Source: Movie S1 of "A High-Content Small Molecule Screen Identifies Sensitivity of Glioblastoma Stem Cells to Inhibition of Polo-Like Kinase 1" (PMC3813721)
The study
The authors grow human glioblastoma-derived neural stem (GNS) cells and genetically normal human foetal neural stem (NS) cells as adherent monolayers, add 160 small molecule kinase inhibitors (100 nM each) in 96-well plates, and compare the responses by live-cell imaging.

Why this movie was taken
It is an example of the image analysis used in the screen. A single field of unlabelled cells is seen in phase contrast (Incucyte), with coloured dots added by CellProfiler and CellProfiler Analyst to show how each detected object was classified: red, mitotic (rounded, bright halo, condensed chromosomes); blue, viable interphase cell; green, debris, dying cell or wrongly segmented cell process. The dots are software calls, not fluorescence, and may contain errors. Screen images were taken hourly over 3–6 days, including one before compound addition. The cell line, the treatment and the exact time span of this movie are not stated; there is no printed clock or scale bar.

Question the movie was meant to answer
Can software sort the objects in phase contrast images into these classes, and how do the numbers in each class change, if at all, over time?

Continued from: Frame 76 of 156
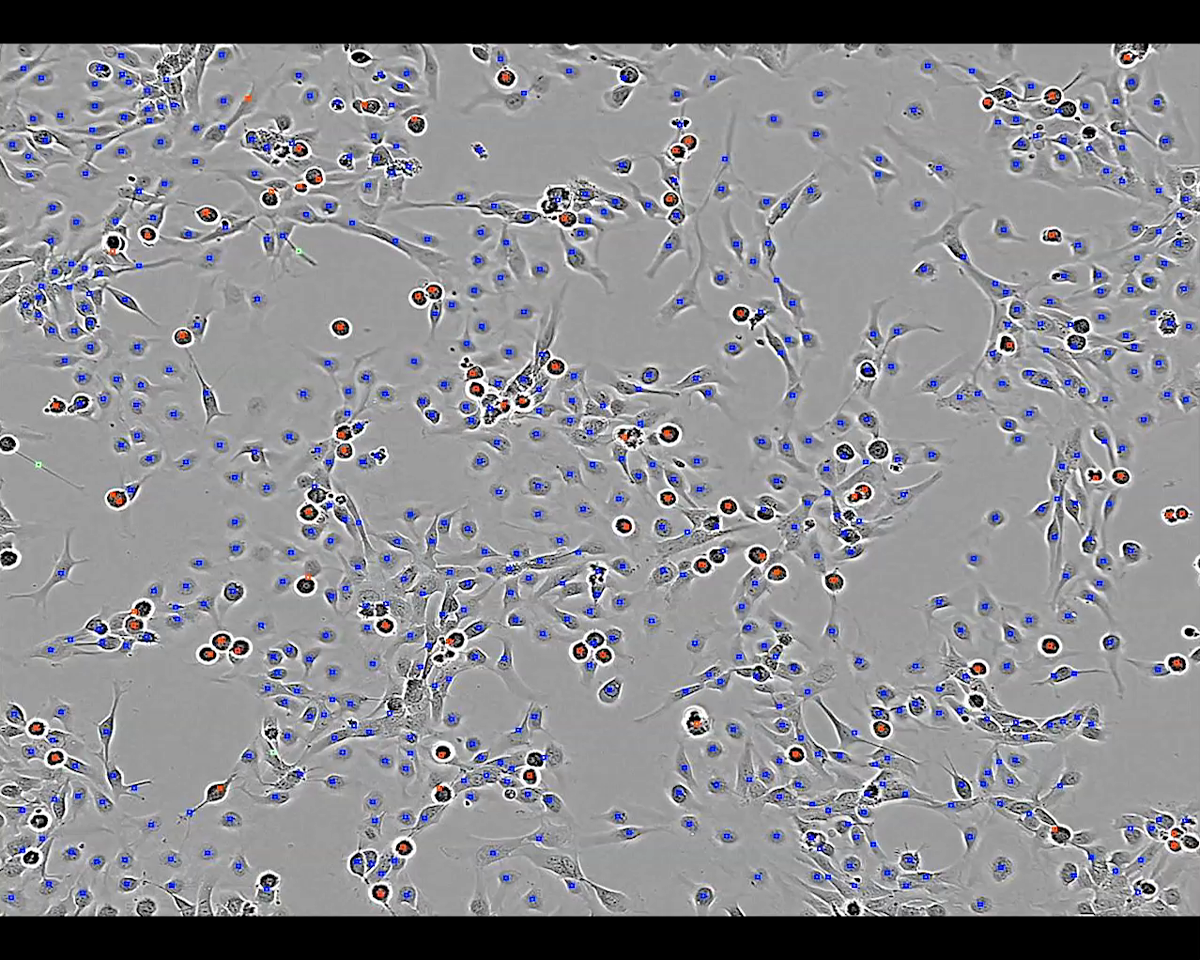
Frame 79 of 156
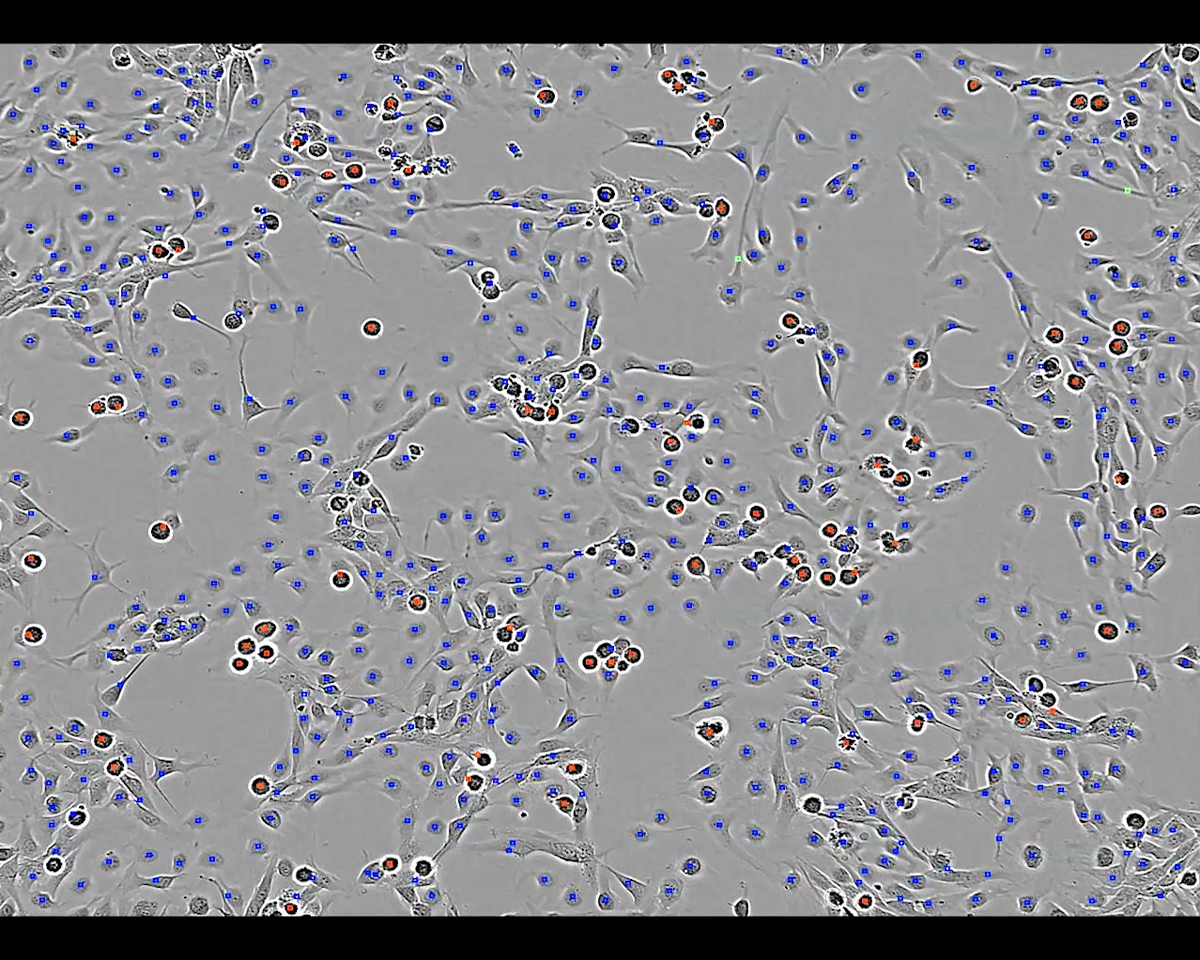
Rounded cells are still turning over faster than the flat total of about 75 mitotic calls suggests. Left of centre, beside the clearing, one or two compact round cells give way to spread, elongated cells without obvious new blebs, as expected if falling cyclin B and CDK1 activity allowed mitotic exit and re-adhesion.

Meanwhile, two groups of three round cells below centre become groups of four and about six. In the larger group some bodies are smaller than the three cells before, so they may be daughters, perhaps of unequal divisions, or early fragments of dying cells; neighbours newly rounding up could also contribute. Only one picture step separates the two frames, so the sequence cannot be resolved.

The isolated cell in the upper clearing remains compact, now about seven hours if pictures are hourly, so prolonged arrest or failed re-attachment still fits it. On the left edge of the central cluster, round cells look more ragged and lose their mitotic calls, probably marking death. On the upper stream, a crowded group of round cells opens into two intact ones beside a granular spread cell.

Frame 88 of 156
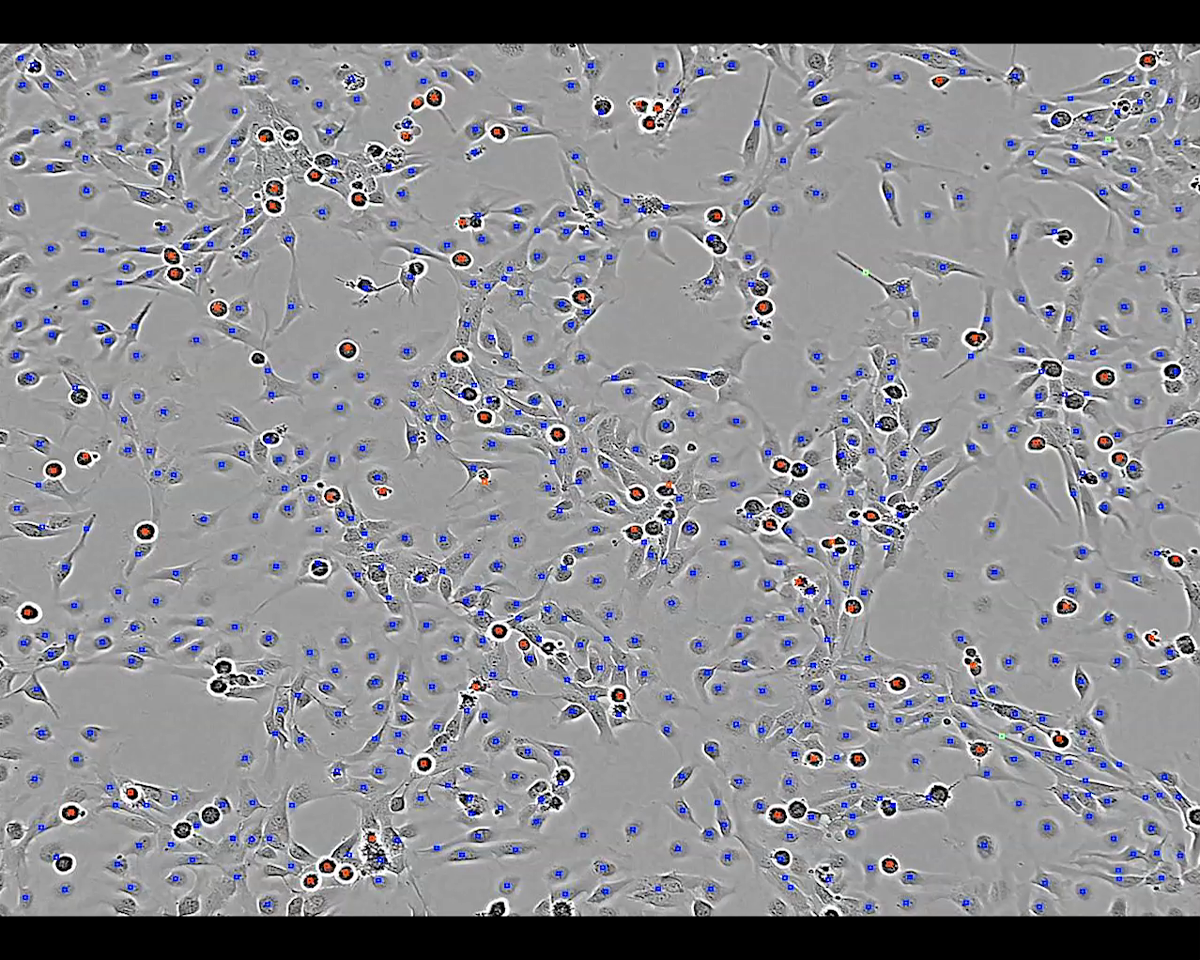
Rounded cells keep leaving this state by two routes while others enter or stay held: mitotic calls touch 85 at frame 82 and slip to about 70, while viable calls rise to about 640. The large group below centre breaks up between one picture and the next, leaving a bleb cluster beside spread cells. Mixed death and re-adhesion probably explain this, but the sampling cannot assign each cell a fate. The crowded central cluster opens into a stream of elongated cells with far fewer round ones, as expected if cells exited mitosis and rebuilt focal adhesions, though migration could contribute.

Some cells remain held. The isolated cell in the upper clearing is still compact, about ten hours on if pictures are hourly, and another near the left edge stays round throughout. In the lower-left clearing, the group of four turns partly ragged, and two intact round cells remain beside small bodies and flatter neighbours. All lose their mitotic calls, so the call here does not separate the live from the dying.

Spread cells move into the clearing below centre, so motility persists.

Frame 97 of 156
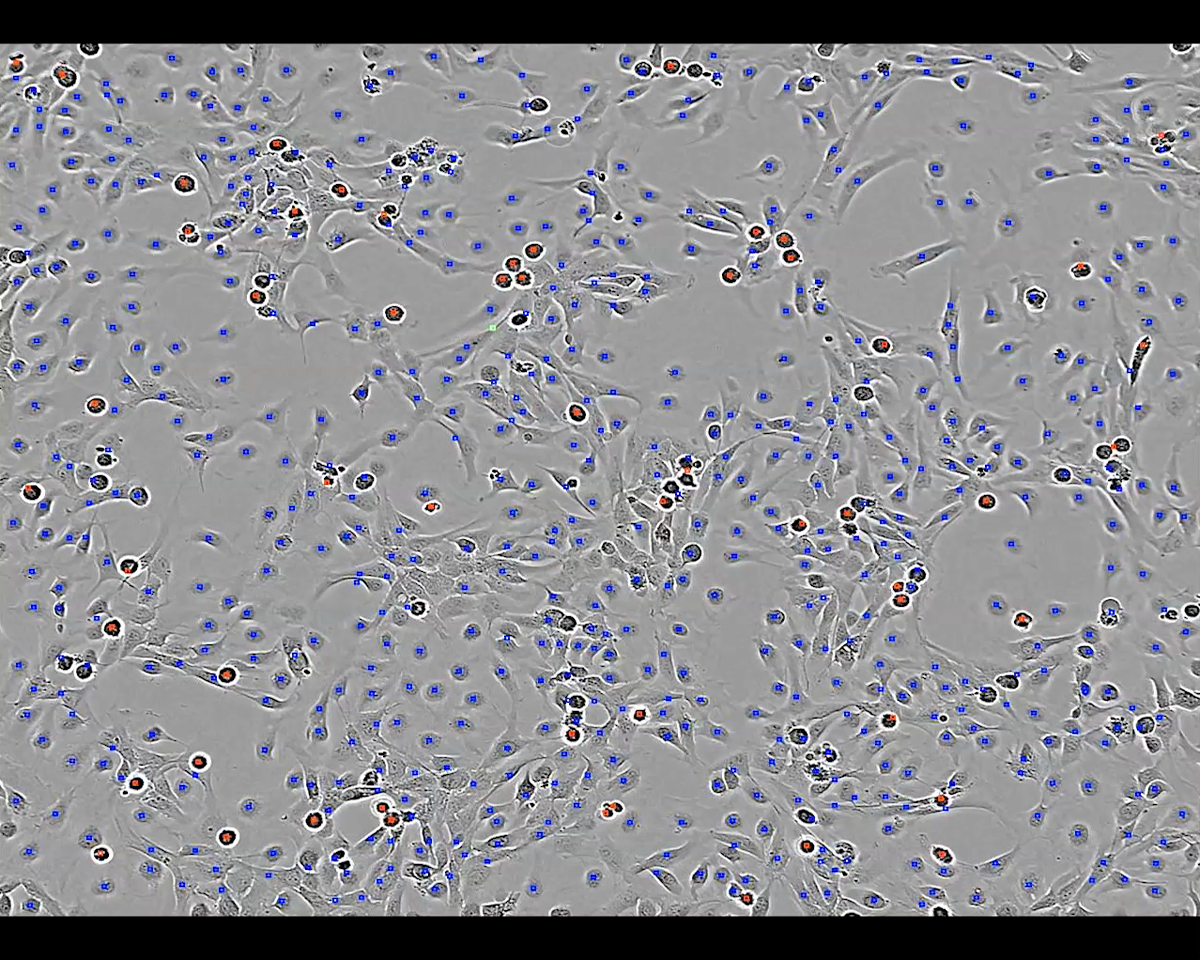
Fewer cells are now held rounded: mitotic calls fall steadily from about 70 to about 55, a modest drop suggesting that exit and death are slightly outpacing entry. In the lower-left clearing, one of the two intact round cells gives way to a flatter cell by frame 94 while the other stays compact, as expected if one exited mitosis and re-adhered while its neighbour did not.

New cells still join the pool. On the right-hand central stream, a chain of four or five compact bodies is present by frame 94, and four remain at frame 97. In the upper centre, three round cells are followed by a group of four, which stays compact. The isolated cell in the upper clearing is probably still round at the end, shifted only slightly, about thirteen hours on if pictures are hourly.

Death continues too. In the lower right, ragged bodies end as a bleb cluster beside a still-round cell, and blebs gather along the upper-left stream. Most carry the viable call, so the lower mitotic count is not simply recovery.

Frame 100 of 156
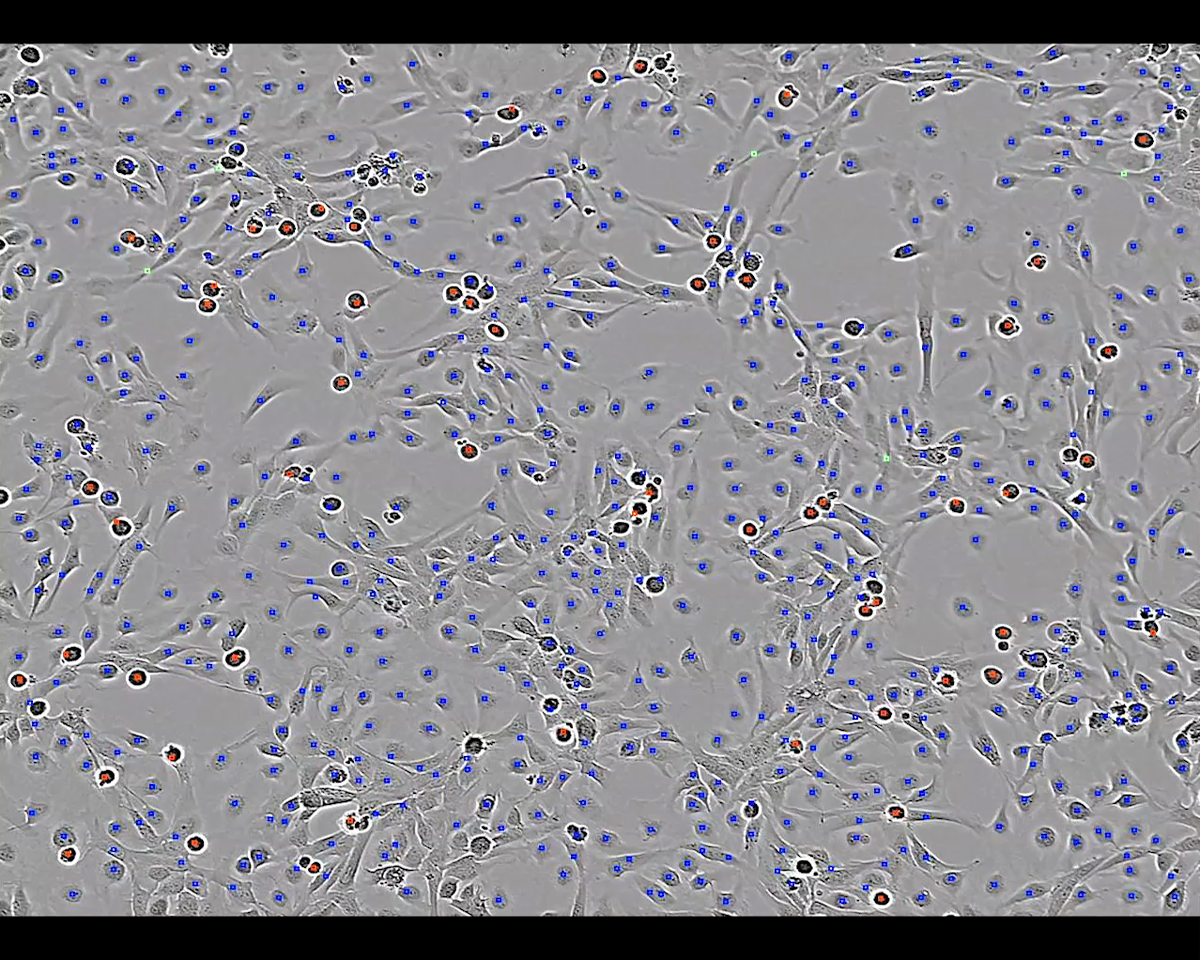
Rounded cells mostly hold their state over this single picture step: mitotic calls stay near 55 and viable calls near 650, so entry and loss look roughly balanced. The four compact bodies on the right-hand central stream, the group of four in the upper centre and round cells beside the lower-right clearing all persist. If pictures are hourly, one more hour of rounding says little by itself. The right-stream group, however, has now lasted three pictures, which is compatible with slow exit and cyclin B still protected from APC/C, but does not prove arrest.

The cell in the upper clearing is probably still round, beside spread cells that have moved in around it. If so, its long hold is the best case here for arrest or failed re-attachment.

Two of the upper-centre four lose their mitotic calls while staying round, and one of the right-stream four still has none, so call changes need not mean fate changes. Bleb clusters remain, without a clear new wave of death. Spread cells keep their processes; much of their shared displacement is field shift rather than migration.

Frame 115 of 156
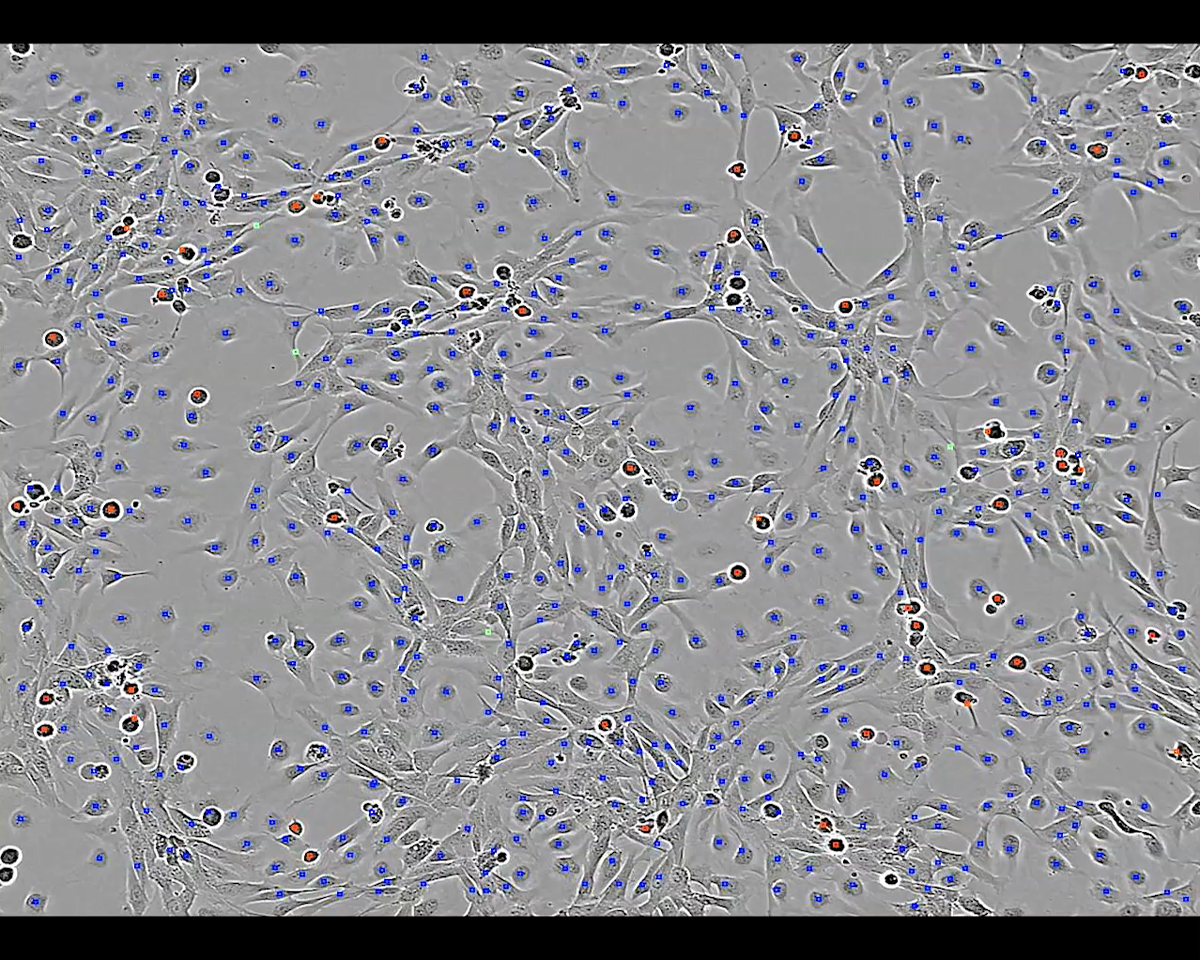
Some cells remain held in the rounded state while neighbours die or spread. Mitotic calls swing between 47 and 66 without a clear trend, ending near 50. Two isolated round cells right of the central cluster persist throughout. If pictures are hourly, that is five hours, longer than an ordinary mitosis of about an hour, and fits a checkpoint still protecting cyclin B. One drifts toward the other without flattening, as a weakly anchored cell might, so failed re-attachment is also possible. The compact group on the right-hand stream also lasts for most of the interval.

In the central cluster, four round cells become a changing mix of round cells and blebs, ending as about three intact cells beside small bodies. Just below and to the left, a rounded pair gives way to ragged fragments with no visible daughters, favouring apoptosis. Viable calls on round cells still make the mitotic count an underestimate in places.

Spread cells form long, aligned streams, especially in the lower centre. Adhesion and motility therefore continue, and some of these cells may be survivors that left mitosis.

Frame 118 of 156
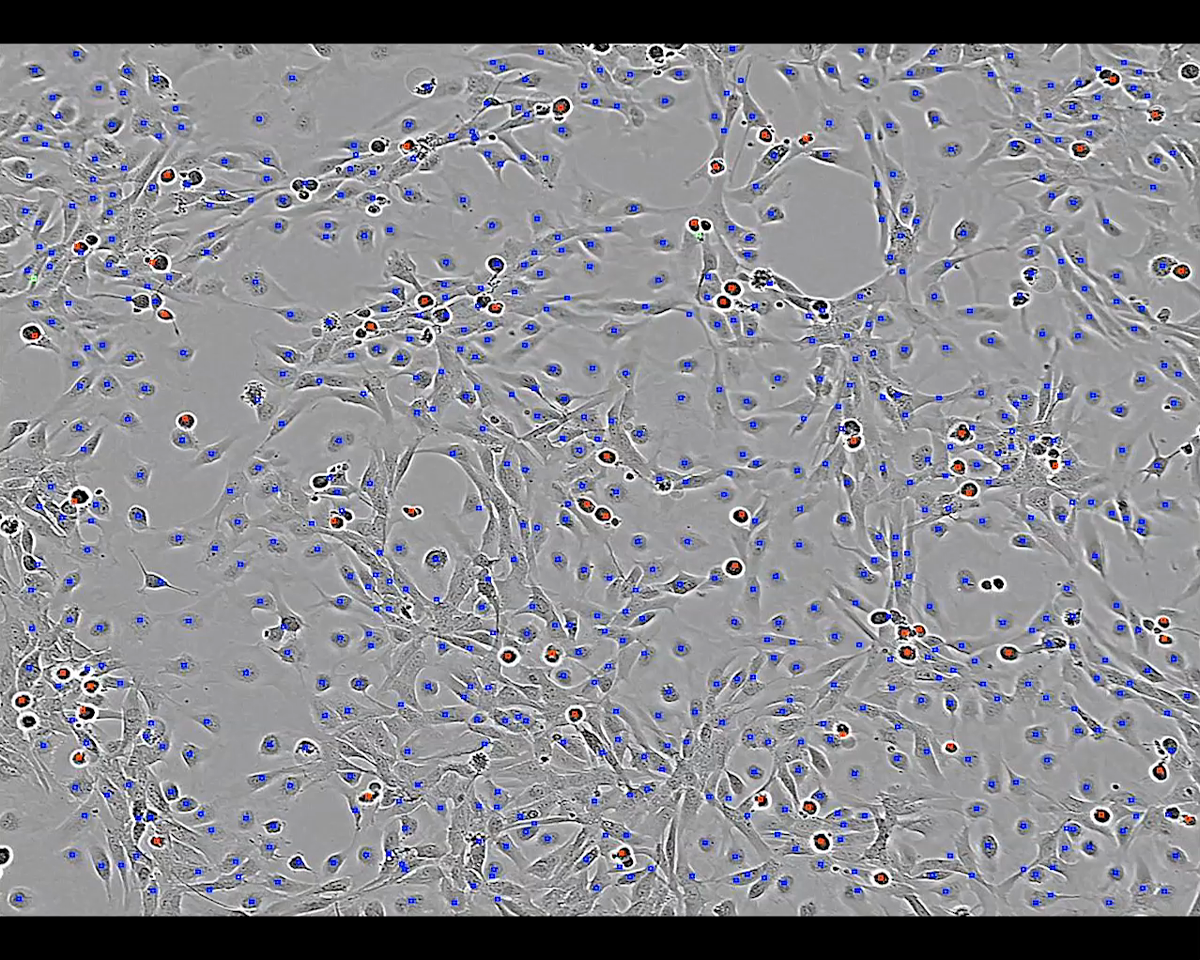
Cells are still being held rounded while a few enter or leave, so the rounded pool is probably steady. Mitotic calls rise from about 50 to about 60 in one picture step, but at least five of these, including pairs in the upper centre and right of the central cluster, appear to be cells already round and only now called mitotic.

The two isolated cells right of the central cluster stay compact, about six hours on if pictures are hourly, as expected if cyclin B remains protected. In the lower right, a thick, refractile, elongated cell gives way to a round one, probably by retracting for mitosis, although contraction before death would look similar.

Below the right-hand stream, a haloed cell with a tail is replaced by a small spindle cell, suggesting re-adhesion. At the lower edge of the upper clearing, a round cell turns ragged and gains the viable call, favouring death. Two small bodies in the right clearing remain unflattened and lose their call; they could be failing daughters or apoptotic fragments.

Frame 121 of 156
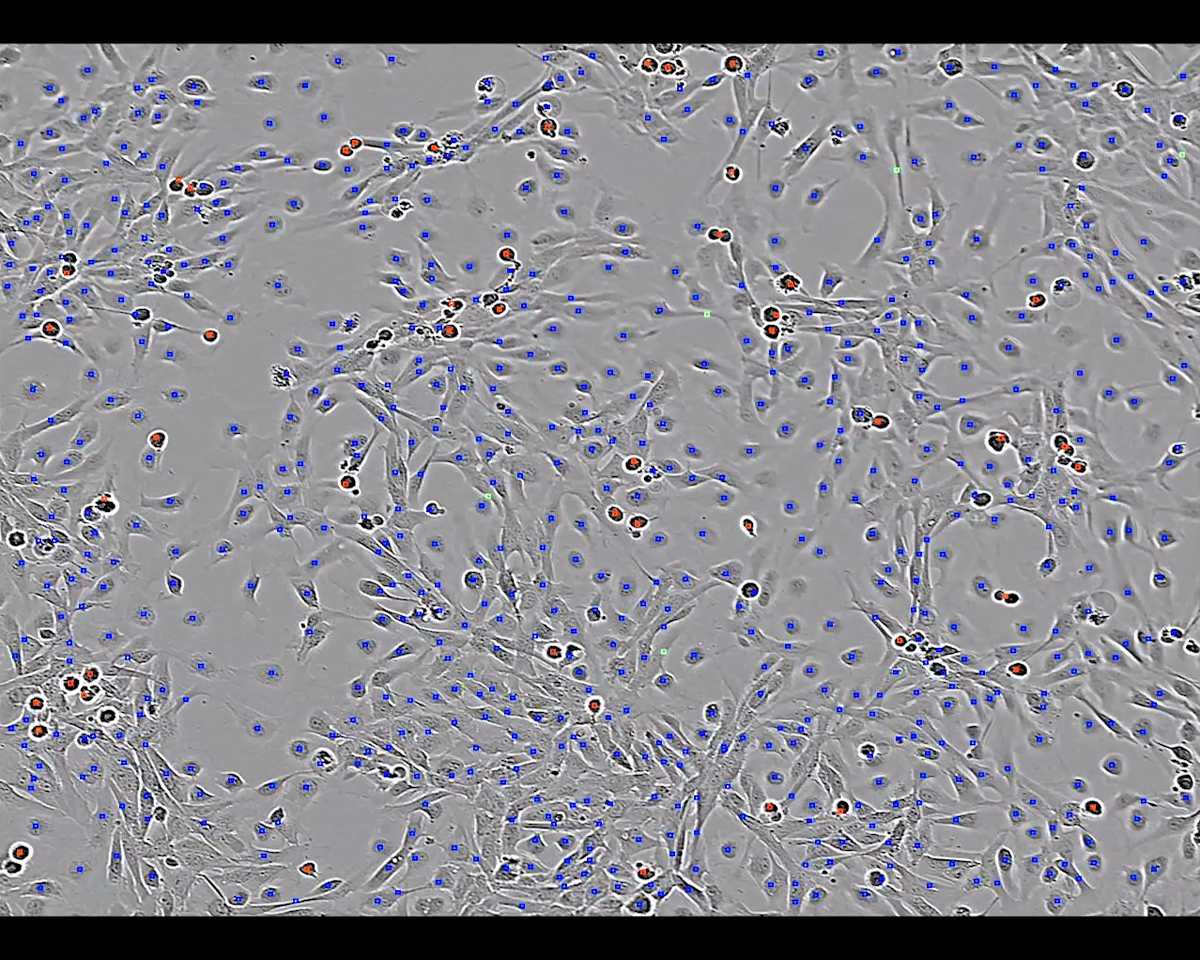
Cells held rounded are starting to meet their ends at different times. Of the two isolated cells right of the central cluster, one shrinks to a small, tapered, ragged body, probably dying after staying round in eight pictures, about seven hours if pictures are hourly. Its neighbour stays compact. Cells arrested together in other cultures also diverge like this, because cyclin B loss (slippage) and a death pathway run independently and compete within each cell (PMC3006339), with MCL1 loss a likely death timer (PMC4868679).

Most other round groups persist, including the pair just below centre, two pairs beside the upper clearing and about six cells at the lower left, so release remains slow. On the left of the central cluster, one round cell probably gives way to two smaller, irregular bodies, either early fragments or unflattened daughters.

Mitotic calls fall from about 60 to about 50 in one picture step, within counting error. The intact isolated cell loses its call while its dying neighbour keeps one, and the two small bodies in the right clearing regain theirs without flattening. Spread cells still form streams, without widespread loss.

